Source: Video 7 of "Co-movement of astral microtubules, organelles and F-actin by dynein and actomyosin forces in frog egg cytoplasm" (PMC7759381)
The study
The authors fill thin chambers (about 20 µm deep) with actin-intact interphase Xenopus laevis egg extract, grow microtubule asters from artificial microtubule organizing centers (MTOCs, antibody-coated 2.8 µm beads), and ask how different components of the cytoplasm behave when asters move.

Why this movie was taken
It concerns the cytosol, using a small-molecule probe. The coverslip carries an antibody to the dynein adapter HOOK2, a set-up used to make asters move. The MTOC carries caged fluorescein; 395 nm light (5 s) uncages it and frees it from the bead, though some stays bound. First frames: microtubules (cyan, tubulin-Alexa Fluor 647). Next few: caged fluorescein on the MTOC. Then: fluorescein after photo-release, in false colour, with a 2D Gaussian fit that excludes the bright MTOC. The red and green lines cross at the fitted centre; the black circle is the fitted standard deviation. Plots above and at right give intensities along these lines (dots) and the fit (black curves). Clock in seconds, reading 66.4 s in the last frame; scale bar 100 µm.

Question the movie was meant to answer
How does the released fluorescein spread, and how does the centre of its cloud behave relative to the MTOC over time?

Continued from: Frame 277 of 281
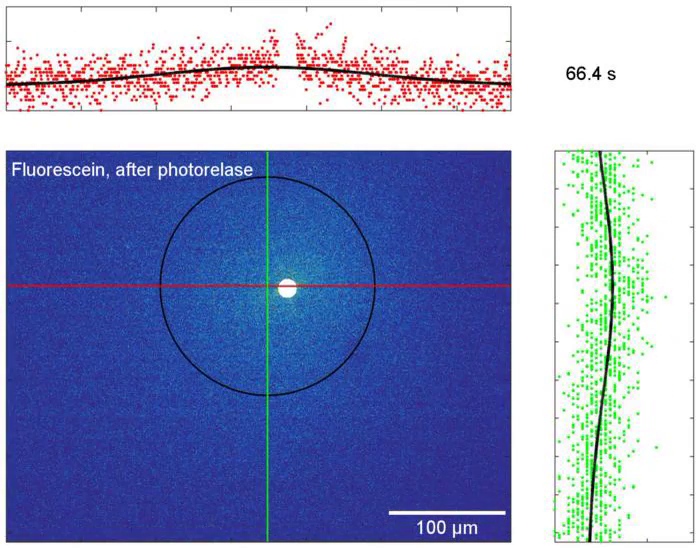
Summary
Dynein on the coverslip probably pulls on a large interphase aster, moving its microtubules, organelles and trapped particles as a connected gel. Before release (frames 1–56), the aster slid coherently; inclusions over 100 µm away kept pace with the MTOC, and caged dye stayed on the bead. After uncaging, fluorescein spread through the mesh as a round cloud. Its standard deviation rose from about 32 µm (7.0 s) to 67 µm (34.0 s) and 93 µm (66.4 s), an average apparent diffusion coefficient near 60 µm²/s.

The aster follows a smooth loop. It reversed around release, ran about 31 µm one way between 7.0 and 34.0 s, reached its turning point at about 45 s, and by 66.4 s had come back to 17 µm along that axis while shifting 19 µm sideways. Path length since 7.0 s is roughly 60–65 µm, net displacement about 25 µm. Two faint puncta 140–155 µm from the bead made the whole loop with it, their spacing constant within 2–3 µm (frames 24–276).

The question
Largely answered. Fluorescein broadens evenly and diffusively (frames 78–276). Its centre moves with the MTOC, so cytosol appears to be carried with the aster. The best evidence is 7.0–34.0 s (frames 78–168): the cloud covered about 90% of the bead's main displacement, ending 6 µm away, and it then reversed with the bead. The fitted gap grows to 17 µm by the end, nearly all sideways, but most of this is probably not real slip: the extract's background is uneven, and allowing for it the centre stays within roughly 2–6 µm of the bead. That correction is approximate, because it is read from the false-colour display. Stage drift or chamber flow could add to the shared motion, and no mark known to be fixed to the coverslip excludes them.

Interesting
1. The aster reverses twice. Another movie of this coverslip-dynein set-up shows an aster circling with a period near 65 s and excursions near 25 µm, so an oscillation driven by competing dynein pulls is likelier than drift of the stage. The movie does not report dynein directly. Test with coverslip-fixed beads, dynein inhibition and control-antibody surfaces.

2. The fitted cloud follows the main axis better than the sideways turn: after 34.0 s the bead moved about 19 µm sideways, the fitted centre about 7 µm. Distant puncta shared the turn fully, so outer gel left behind is unlikely, and the background slope can account for most of the difference. A few micrometres of true permeation remain possible. Test by background-subtracted fits on raw images, and by releasing dye at several distances.

3. Fitted dye (peak times area) rises nearly threefold, mostly before 34 s, if plots share a scale. Dye may keep leaving the bead, or glare may distort early fits. Even if all of it is new dye, still fluid would shift the centre only about 7–8 µm by 34.0 s, not 28. Moderate confidence. Test with immobile beads and dye uncaged away from the MTOC.

